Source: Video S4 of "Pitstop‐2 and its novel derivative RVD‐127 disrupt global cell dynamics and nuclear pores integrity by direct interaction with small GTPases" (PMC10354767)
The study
Pitstop-2 was introduced as an inhibitor of clathrin-mediated endocytosis, but other effects have been reported. The authors look for other protein targets of the compound in cultured human endothelial cells (EA.hy926 line) and test what it does to living cells.

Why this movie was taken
It is one of three matching time-lapses (solvent DMSO, Pitstop-2, the derivative). This is the Pitstop-2 one; the last frame carries the label "Pitstop-2 washout". Single panel, differential interference contrast (DIC), no fluorescent marker; grey levels show cell relief and edges. One image every 30 s; 181 frames, about 90 min. Protocol: about 30 min untreated in serum-free medium, about 30 min with 7.5 µM Pitstop-2, then about 30 min after washout with serum-containing medium. By frame count the changes should fall near frames 61 and 121; exact frames are not stated. No scale given.

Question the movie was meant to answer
How do the cell's shape, edges and movement compare before, during and after exposure to Pitstop-2?

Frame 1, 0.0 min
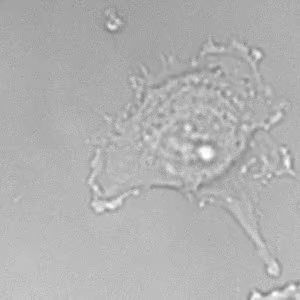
This endothelial cell (EA.hy926) is spread on its substrate and untreated, in serum-free medium, with several protrusive edges competing around its perimeter. In cells like this, Rac1 drives Arp2/3-branched actin to push out thin lamellipodia. Edges that fail to adhere lift and fold back as ruffles, while integrin adhesions and Rho-driven myosin contraction anchor and retract the rest. Membrane traffic, including clathrin-mediated endocytosis, recycles integrins and membrane to support this.

The frame fits that balance. A flat, organelle-poor lamella ends in a thick, high-relief rim, probably a ruffle, and a second broad lamella on the opposite side has a similar irregular margin. Between them, short spikes could be filopodia or retraction fibres. Smooth, inward-curved edges suggest contractile actin bundles under tension between adhesions, and a long process with a swollen tip looks like a tail still attached, though one frame cannot show whether it is retracting. Granules and vesicles crowd the thicker cell centre; the large, very bright body there may be a vacuole or lipid droplet. A neighbour's ruffled edge lies just beyond the tail.

Pitstop-2 will test whether this edge activity depends on its targets, clathrin or others, and washout whether any effect reverses, although serum returns then too and can itself stimulate ruffling.

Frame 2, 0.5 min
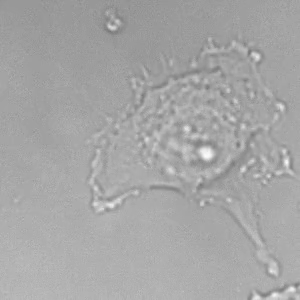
The untreated cell is remodelling its edge piece by piece, and one stretch changes markedly within 30 s. On the flank beside the granular cell body, a raised, elongated ridge has shortened into a compact knob, and a thin margin now runs more clearly from it to the knob at the corner of the neighbouring lamella. The likeliest reading is a ruffle folding and being reabsorbed while the thin sheet between the two knobs holds or spreads slightly. Fast actin turnover, with branched assembly at the rim and cofilin-aided disassembly behind it, would allow this speed. A slight focus shift may make the margin look sharper.

The tail's tip has stayed in place, so it is probably still adherent, but a second swelling has appeared just behind it, perhaps cytoplasm or membrane gathering in the shaft. The large ruffled lamella, the spikes and the inward-curved edges hardly moved. Edge activity is therefore local and asynchronous before any drug.

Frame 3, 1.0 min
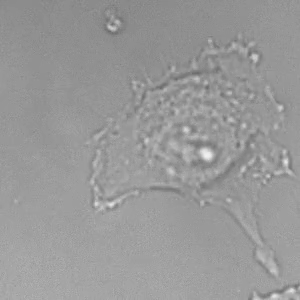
The cell is still untreated, and the end of its long process has reshaped most. The two rounded swellings at its tip have become one flatter, spear-shaped paddle that is wider than the shaft and pointed toward the neighbour, with only a slight advance. A bulb of cytoplasm has probably spread onto the substrate as a small actin-driven lamella. My earlier reading of a passive tail now looks too simple, because this end can protrude as well as anchor.

The main edges keep turning over. The rim of the large lower lamella has thinned, as if its ruffle were settling or being resorbed, without the edge clearly moving. On the flank between the two knobs, the margin has lost relief near the upper knob but remains raised near the lower one, so that sheet may have flattened. Between the spikes on the opposite side, a thin edge now links some of their bases, perhaps a low lamella filling the gap. Granules have shifted slightly in the cell body, while its overall outline holds.

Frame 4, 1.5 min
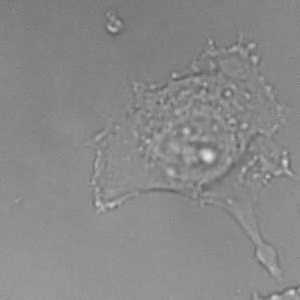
The untreated cell is now drawing in part of its spiked margin while its long process keeps probing forward. Along the edge above the granular body, several fine spikes have shortened or vanished, and one has become a rounded bead against the body's smooth border. That weakens my suggestion that a low lamella was filling the gaps there. Retraction is likelier, with the spikes losing their hold and actomyosin tension taking up the slack.

On the opposite flank, the lower knob has dispersed within 30 s into a low, irregular fringe with a faint spike, as expected if a ruffle collapses and its actin is recycled. The paddle on the process has broadened at its base and sent a finer tip toward the neighbour, supporting active protrusion.

Small granules have rearranged, probably by a mix of motor transport and jostling, though a slight focus change may exaggerate this. The large lower lamella barely moved.

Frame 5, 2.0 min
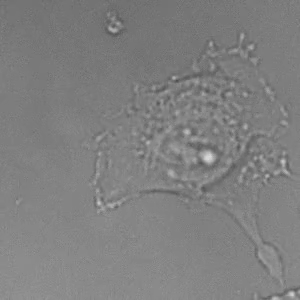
The untreated cell is rebuilding the flank where a ruffle collapsed 30 s ago. The low fringe there has resolved into short, raised ridges along a more continuous margin, lying slightly farther out at its lower end. Fresh Arp2/3-driven actin assembly probably pushed the sheet out again and parts of its rim are lifting, so the earlier collapse looks like one phase of a protrusion-ruffling cycle rather than lasting retraction.

The paddle on the long process keeps widening, mainly on one side, with its tip slightly nearer the neighbour. Cytoplasm and membrane are probably still feeding a spreading front while the narrow shaft stays under tension. Between the granular body and the large lower lamella, a faint thin edge has appeared, perhaps a new low protrusion, while that lamella's main rim holds.

Inside, a prominent ringed vesicle has lost its halo and the granules look rearranged, but a small focus shift could explain much of this, so I would not infer altered trafficking.

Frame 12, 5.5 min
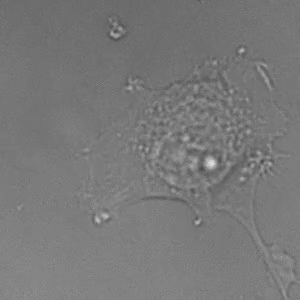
The untreated cell is turning over most of its ruffled rim while its spread outline largely holds. On the broad lamella away from the long process, the raised ridges broke into short pieces and faded by about 4 min, leaving a thin margin slightly farther out. Actin in the folded rim was probably recycled as the sheet flattened and spread. Radial streaks then showed near its corner, perhaps actin bundles or folds, and a compact ruffle or bleb had formed there by 5.5 min.

New activity starts elsewhere: a knobbed protrusion emerged above the granular body and became star-shaped, so the retraction there was temporary. A ridge rose on the far lamella at 5 min and lengthened within 30 s, faster than a whole edge is moving. The low protrusion near the inward-curved edge became a pointed extension, supporting that earlier guess.

Beside the process, scattered ruffles gathered into a spiky cluster. The paddle spread a sideways veil, confirming it protrudes actively. The smooth curved edge persists, probably under steady actomyosin tension.

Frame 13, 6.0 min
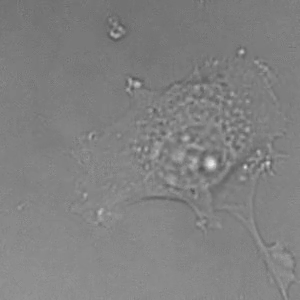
The untreated cell is spending its folded ruffles while pushing thin sheet out around them. At the corner of the broad lamella away from the long process, the compact knob has opened into a low, irregular fringe with a faint margin beyond it. That favours a ruffle over the bleb I also considered, since a bleb would more likely shrink back as a smooth dome. Higher on this flank, a faint edge also lies farther out, with a new small knob behind it. Rac–Arp2/3 actin assembly is probably extending both stretches.

The long ridge on the far lamella has already broken into granular pieces and a fine line, so it lasted about a minute. The star-shaped protrusion above the cell body and the spiky cluster beside the process have both condensed into beads, probably as their spikes folded or retracted. The pointed extension's beaded tip has instead sprouted short projections, and the paddle's veil has a sharper corner.

Granules look more distinct, probably partly from focus; the curved, tensed edge holds.

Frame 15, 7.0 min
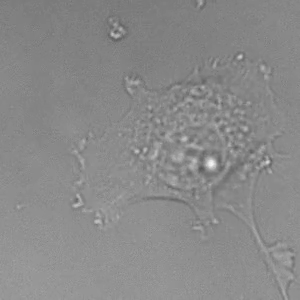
The untreated cell has re-ruffled almost the whole front of its broad lamella, so the flattening I described at 6 min was one phase of a cycle. Within 30 s the faint margin raised a curved ridge and a thickened corner, and by 7 min a broken chain of short ridges ran along most of it, with little net advance. Rac–Arp2/3 actin probably keeps assembling at a rim that is poorly anchored, so growth lifts the sheet instead of carrying it forward. Streaks behind the corner could be folds or actin bundles.

The beaded protrusion above the cell body reopened into a small fan, so it had probably folded rather than retracted for good. The pointed extension has widened into a forked, knobbed tip. By contrast, a bead on the upper margin moved steadily inward, suggesting local retraction or rearward actin flow.

The tensed curved edge and the paddle's position hold. Granules look blurred and rearranged, at least partly from focus.

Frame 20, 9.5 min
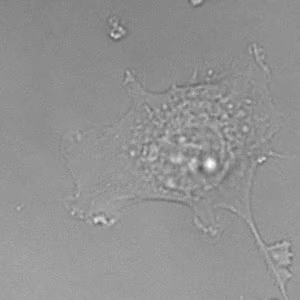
The untreated cell converts ruffling into real outward spread at two places. At the upper corner of the far lamella, a knob gave way to a faint veil, which pushed farther out before a long ridge rose near its new margin. Sheet extension first and lifting second fits Rac–Arp2/3 growth outrunning adhesion. The broad lamella's ridges also flattened, and its upper margin now lies farther out, so rim growth there does sometimes yield advance. Its lower corner kept folding, from knob to chain to compact cluster.

Elsewhere the cell draws in. The small fan narrowed to a stalk beside a deepening concave edge, while the border above the granules straightened, probably under actomyosin tension. The spiky cluster shrank to a bead, and the paddle's rim became more notched.

A smooth oval outline, probably the nucleus, is clearer, perhaps through focus. The very bright body lies within it, so a nucleolus now rivals my earlier vacuole or droplet reading, though a droplet above the nucleus remains possible.

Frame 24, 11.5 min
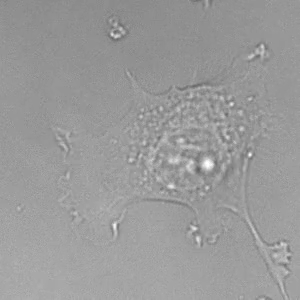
The untreated cell is now gaining ground at its broad lamella and the small forked extension while giving it up on the process-side flank. At the broad lamella's lower corner, the compact ruffle split into two thick bars, still standing at 10.5 min. By 11 min a thin sheet had appeared beyond them, and by 11.5 min the bars had mostly dispersed while the sheet spread farther, leaving one ridge beside the tensed curved edge. The upper corner also moved out and re-ruffled. New Rac–Arp2/3 actin has probably gained enough adhesion here to advance, even as parts of the rim still lift.

The forked extension filled out into a rounded fan by 11 min, then its rim broke into ruffles, again sheet first and folding second.

Beside the process, the bead's spikes disappeared and it slid inward with the adjoining edge, as expected when adhesions release under actomyosin tension. The bead above the granular body reached the border and disappeared there, fitting retraction or rearward flow. The small fan thinned to a spike. The far lamella's ridge only refolded at its corner, and the paddle held.

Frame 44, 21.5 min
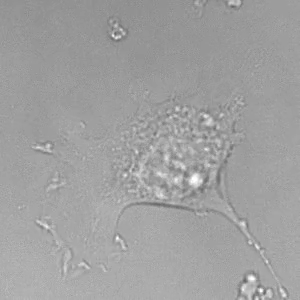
The untreated cell has given up its competing fronts and polarised, keeping the broad lamella as its leading edge and pulling in the opposite side. The far lamella first narrowed over several minutes into a tapered extension and frayed into fine strands by 18 min. Strands still reached out at 18.5 min, and by 19 min nearly all had snapped back. Slow narrowing followed by loss within about 30 s fits actomyosin tension building until adhesions release, with the strands as retraction fibres. The cell body recoiled toward the front; the nucleus shifted that way and its inner bodies tilted with it. The very bright body moved along too, which favours a nucleolus. A bright cluster appeared at the withdrawn corner in that same step, so it is probably piled-up membrane or vesicles.

The fan I described as gaining ground shrank to spikes and vanished, so the curved edge now runs unbroken to the process. The paddle also collapsed, leaving a thin, beaded tail still attached at its tip. Meanwhile the broad lamella's rim kept ruffling as it advanced. Large retractions therefore occur without Pitstop-2.

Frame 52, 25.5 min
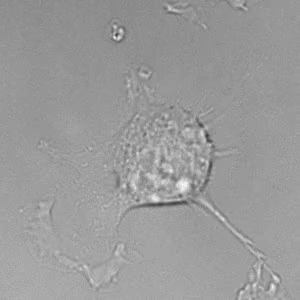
The untreated cell has let go of more of its rear. Until about 24 min the flank beside the tail was still pinned at its corners and curved inward. By 25 min most of it had pulled free, and it now bulges as a steep, rounded border with straight spikes outside it, probably retraction fibres marking old adhesions. Slow tension followed by sudden release fits actomyosin contraction overcoming integrin adhesion. The broad tail base collapsed into a narrow root, and the nucleolus-like body shifted toward the front as the cell body compacted.

The tail smoothed its beads, perhaps as it was stretched. Its far end now looks forked where the neighbour's spiky, ruffled edge meets it, so contact is plausible, but I cannot tell whose branches these are.

The leading edge stayed active: its lower ruffles joined into a chain, then broadened into folded sheets, while a new ruffled protrusion grew from the upper margin. The knob between them thinned into strands, so the front may be splitting into separate lobes. Rounding of the rear thus precedes the expected drug addition.

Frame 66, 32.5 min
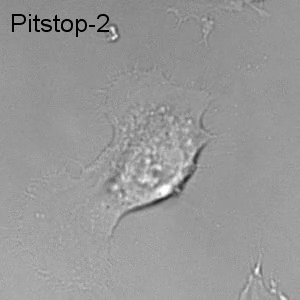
The cell finished polarising before the drug, then its edges went quiet within about a minute and a half of Pitstop-2. The upper protrusion was already opening into a ruffling fan at 26.5 min, and the lower front spread outward, while the tail still held. Between 27.5 and 28 min the tail let go of its far end and recoiled to a beaded stub, then to a knob at the rear border by 28.5 min; the neighbour kept its branches, so at least some of that fork was the neighbour's. The fan thus widened before the tail gave way, so tail release did not trigger it.

The Pitstop-2 label is present at 30 min, when the fan still bears a thick ruffle. That ruffle is in pieces at 30.5 min, and by 31.5 min the fan is wider but its margin is flat, with short spikes that barely move over the next minute. Impaired Rac–Arp2/3 actin assembly or membrane supply could explain this; fibroblasts without Rac likewise form no lamellipodia or ruffles (PMC3817791). Ruffles also lapsed before treatment, but the cell in the matching DMSO movie kept ruffling after the same step, so a medium change alone is an unlikely cause. The neighbours look thinner-edged too.

The very bright mass now abuts the steep rear border, whose relief merges with it, so I cannot tell here whether it lies in the nucleus.

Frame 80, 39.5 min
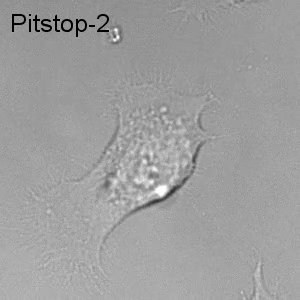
Under Pitstop-2 the cell has stopped renewing its fronts and is slowly drawing them in. No ruffle reappears over these seven minutes, although before treatment ruffles usually returned within a few minutes. The upper fan's margin has moved inward, leaving a dense fringe of straight spikes that was clear by about 36 min; the broad lower front develops similar radial spikes. Because they stand outside a receding margin, most are probably retraction fibres held by old adhesions rather than new filopodia.

Between the fronts, small protrusions have gone and the borders have become smooth, inward-curved arcs. Contractile actin tension therefore probably persists while branched-actin protrusion has failed, as reduced Rac1 activity could explain; lost membrane recycling remains possible. The tail remnant merged into the rear border by 35 min. Both neighbours also lost their thick ruffles, so the response is shared, and the DMSO-treated cell in the matching movie still ruffles and advances over these minutes, which argues against a medium-change effect. Granules still rearrange, so the interior is not frozen.

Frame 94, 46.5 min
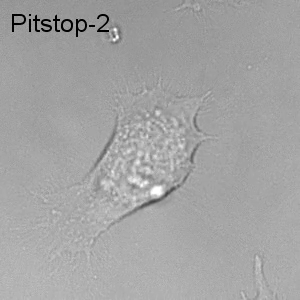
Under Pitstop-2 the cell keeps contracting without rebuilding its fronts, and the broad lower front has now lost one of its anchors. Its rear-side corner held until about 42 min, then withdrew within about a minute, and the long inward-curved border straightened toward the cell body. That speed suggests adhesions giving way under actomyosin tension, so contractility evidently survives the drug. The lower lamella then narrowed more slowly, leaving long radial spikes outside it.

The upper fan also drew in. Its margin became scalloped, with small arcs sagging between the bases of spikes, as expected when membrane is pulled back between remaining attachment points; this strengthens the retraction-fibre reading. The opposite flank's arcs deepened between pointed corners.

No new ruffle or broad sheet offsets these losses, which fits suppressed Rac–Arp2/3 protrusion, though impaired membrane or integrin recycling could contribute. The neighbours' visible edges also shrank to narrower, blunter remnants. Granules still rearrange, and the cell remains attached, with no blebbing or collapse to suggest acute death.

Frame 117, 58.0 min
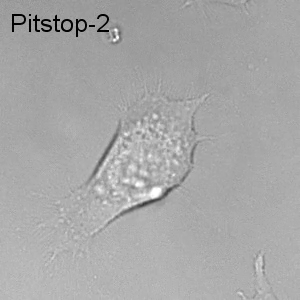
After almost 30 min in Pitstop-2, the cell is still contracting slowly and replacing nothing it loses. The lower front has narrowed steadily, leaving radial spikes and small beads around a shrinking margin, while the upper fan's shoulder has slid inward past its fringe of fibres. No ruffle or new sheet appears, so the block on protrusion, possibly reduced Rac–Arp2/3 activity, has not worn off.

The flank with the deep arcs also yielded gradually. Its middle corner slid in mostly before about 52 min and then crept, with its thin spike still standing outside, so the arc above was nearly straight by about 51 min as its anchor gave way rather than because the edge pushed out. The slow slide suggests adhesions weakening or shifting one by one rather than a sudden release. The upper pointed corner still holds. The opposite border is straighter and casts a stronger edge, suggesting a steeper, thicker cell side under actomyosin tension.

The neighbours' visible edges also stay free of broad ruffles. Granules keep rearranging, though focus affects their sharpness, and the cell remains attached without obvious blebbing.

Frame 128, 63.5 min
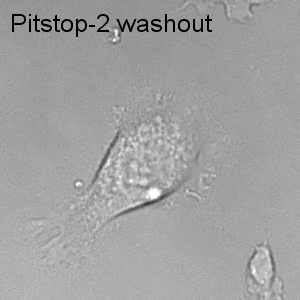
Washout first makes the cell contract, then within about a minute restarts the protrusion it lacked in Pitstop-2. Little changes until the washout label appears at 60 min. The upper fan starts drawing in by 60.5 min, and by 61 min it and the arced flank have pulled into a steep, rounded, beaded border, with old fibres left outside. Serum lipids such as LPA, known to activate RhoA and myosin, may contribute, but cells in the matching DMSO and RVD-127 movies do not round up in this way at washout. Serum or fluid exchange alone is therefore not enough; this cell's already retracted, tensed state may matter.

Recovery is under way at 61.5 min, when the lower front's spikes broaden into small folded sheets. By 62.5 min new sheets appear along the upper corner and flank, where old fibres may provide adhesive tracks. At 63.5 min a thin veil with curled ruffles surrounds much of that flank, whose steep border fades as the cell flattens. Rac–Arp2/3 assembly has probably resumed. The smooth opposite border stays tensed. A round body that appears beside the lower neck at 60.5 min, clear of the border, is probably debris carried in with the medium rather than a bleb.

Both neighbours also spread again, one swelling its narrow process into a broad tip. The block is therefore quickly reversible, but drug removal and serum stimulation cannot be separated here.

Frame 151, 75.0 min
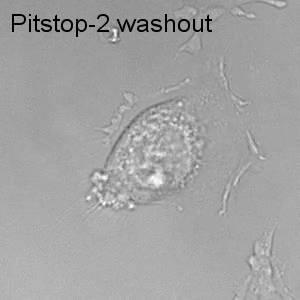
After washout the cell does more than recover: it reverses its polarity, spreading from its upper and formerly arced flanks and giving up the lower front that led before treatment. The veil seen at 63.5 min keeps extending, and by 71 min long ruffles mark a margin far beyond the granular body, as expected if Rac–Arp2/3 assembly and adhesion have resumed. The steep side borders fade meanwhile, so the cell is flattening, and a ruffled sheet emerges even beyond the smooth border I called tensed.

The lower front's recovery was temporary. Its folded sheets break into small lobes by 71 min, then collapse into a beaded rim by 73 min and a compact cluster with straight retraction fibres by 75 min. RhoA-driven contraction probably released its adhesions. Most of the beads could be blebs or gathered membrane, but one is probably the round particle that has stayed beside the neck since washout and is swept into the cluster from about 73 min. The adjoining border steepens again as this rear recoils.

Both neighbours also extend new sheets, so renewed protrusion is shared, though serum may drive it beyond simple drug reversal.

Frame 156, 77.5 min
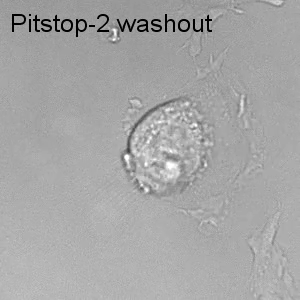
The cell completes its polarity reversal by pulling in its old front, now its rear, while the new front keeps spreading. The beaded rear cluster collapses into the body mostly by 76 min, leaving faint straight fibres where it was attached, and the rear border then keeps sliding inward more slowly. Fast-then-slower recoil fits RhoA–myosin tension released as the last strong adhesions fail. The beads merge into a rim with two bright knobs; the upper one lies where the particle was swept in, so it may not be cell membrane at all. The cell body rounds and shifts toward the new front, carrying the apparent nucleus with it. The very bright mass lies inside that nucleus's oval outline here, which revives the nucleolus reading, though a droplet above the nucleus would look similar.

The sheet beyond the smooth border was temporary: it shrinks to a small remnant as that border steepens. Meanwhile, new sheet wraps around the lower end of the front, and the upper corner branches toward a neighbour without clear contact. Between them, long ridges break into low folds before another rises, so probable Rac–Arp2/3 ruffling continues with little net advance there. The other neighbour also extends, so motility remains restored in both.

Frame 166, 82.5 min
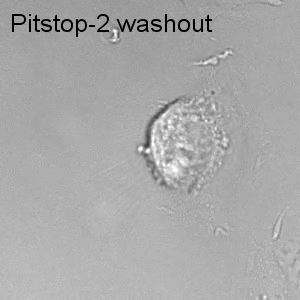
The cell body is now moving into the sheet its new front laid down. The steep rear border and the granular border facing the front shift forward by similar amounts, carrying the bright mass and the apparent nucleus, so this is translocation more than further rounding. The rear moves mostly before about 80.5 min and then slows. Rear actomyosin contraction against front adhesions is the likely driver. Two bright bodies can be told apart inside the nuclear region by 79.5 min where there was one mass, perhaps because the nucleus turned or focus changed. The small sheet remnant behind the smooth border shrinks to a bead by 80 min, leaving short fibres by 81 min. The upper rear knob separates into a stalked pair of beads; the outer one may be the adhering particle, tethered by membrane.

The front mostly turns over in place: a long ridge forms near the upper flank by 79 min, flattens by 80 min, re-forms by 81 min, then gives way to a ridge at the upper corner, although a neighbour could own that one. The lower end also re-ruffles briefly. Rac–Arp2/3 cycling therefore probably persists.

The neighbour below widens, then narrows its raised process to a slender ridge, while the upper neighbour's protrusion fades, through withdrawal or flattening.

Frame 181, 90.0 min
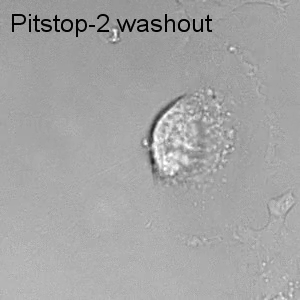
The cell ends the movie as a polarised migrating cell, with a broad thin lamella in front and its granular body behind a smooth, steep rear. The upper-corner ridge is gone by 84 min, and a fold appears along that flank by 85 min. A long raised ruffle follows farther out at 87.5 min, flattens by 89 min and leaves a beaded margin at 90 min. Because these folds run continuously around this cell's front, the earlier upper ridge was probably its own. Rac–Arp2/3 growth now yields some advance as well as ruffling.

The rear creeps forward until about 86.5 min and then holds, while its ragged lower border smooths, fitting sustained actomyosin tension. The inner of the two stalked beads merges into the border, leaving the outer one, possibly the adhering particle. Granules scatter into the flattening front. The lower neighbour widens its slender ridge into a sheet, then narrows it to a paddle between curved edges; contact is unclear.

Fronts therefore turned over before treatment, shrank without renewal in Pitstop-2 and recovered after washout, though serum's contribution remains unseparated.

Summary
A spread endothelial cell balances protrusion, probably Rac1–Arp2/3-driven actin sheets that ruffle when adhesion fails, against actomyosin contraction that pulls poorly held edges inward. Untreated (0–30 min), several fronts competed, cycling between sheet and ruffle within minutes. From about 11.5 to 21.5 min the cell polarised: the broad lamella advanced while the far lamella narrowed, then snapped back between 18.5 and 19 min. The rear flank pulled free by 25 min and the long tail by 28 min. In Pitstop-2 (label from 30 min), ruffles were gone by 31.5 min and did not return. Margins receded, leaving straight spikes, probably retraction fibres, between smooth, tensed borders, while granules still moved. Contraction therefore outlasted protrusion, and the cell stayed attached without obvious blebbing. After washout with serum (60 min), the cell contracted by 61 min, then formed new sheets from 61.5 min. By 75 min its old front was collapsing into a rear, and at 90 min the cell had a broad, thin lamella ahead of a steep, smooth rear.

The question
Before exposure the edges ruffled, advanced and retracted independently (0–29 min; compare 0, 5.5 and 21.5 min). During exposure ruffling stopped and the cell narrowed, fringed by spikes (31.5–60 min; clearest at 58 min). Afterwards broad ruffling sheets returned and the body translocated (61.5–90 min). The movie answers clearly for this cell, and parts of two neighbours changed similarly. In the matching DMSO movie the cell keeps ruffling and advancing, so medium exchange or solvent alone is an unlikely cause; in the RVD-127 movie ruffles are lost, spikes remain and sheets return after washout, as here. Serum returned with washout, so its share of the recovery stays open. The movie cannot show whether clathrin, Rac1 or another target is responsible. Cells without Rac also lack lamellipodia and ruffles (PMC3817791), and Pitstop-2 blocks transferrin uptake even when its clathrin site is mutated (PMC4021354), so a target other than clathrin is plausible. Large retractions also occurred untreated.

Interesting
1. The cell reversed polarity after washout. Losing its active fronts may have erased its polarity memory, or serum or neighbours may have redirected it. The DMSO-treated cell kept its direction, but that is one cell against one. The reversal is clear; the cause is uncertain. Track many cells with a Rac1 activity sensor, comparing washout with and without serum, and DMSO.

2. Contraction came within about a minute of washout, just before full spreading. Serum lipids such as LPA may activate RhoA faster than protrusion recovers, but neither the DMSO nor the RVD-127 movie shows this rounding at washout, so serum is not enough by itself. A cell already stripped of its fronts may be more easily pulled round. I am moderately sure of the order, unsure of the mechanism. Test serum-free washout, LPA alone and a ROCK inhibitor, with a RhoA sensor.

3. The first new sheets arose among spikes left by retreating edges. Remaining adhesions may guide regrowth, speeding recovery, much as daughter cells respread along retraction fibres after division (PMC7614879). The overlap is visible, but guidance here is a guess, since edges often regrow near old margins. Image paxillin and membrane together, then sever fibres by laser before washout and see whether local regrowth is delayed.

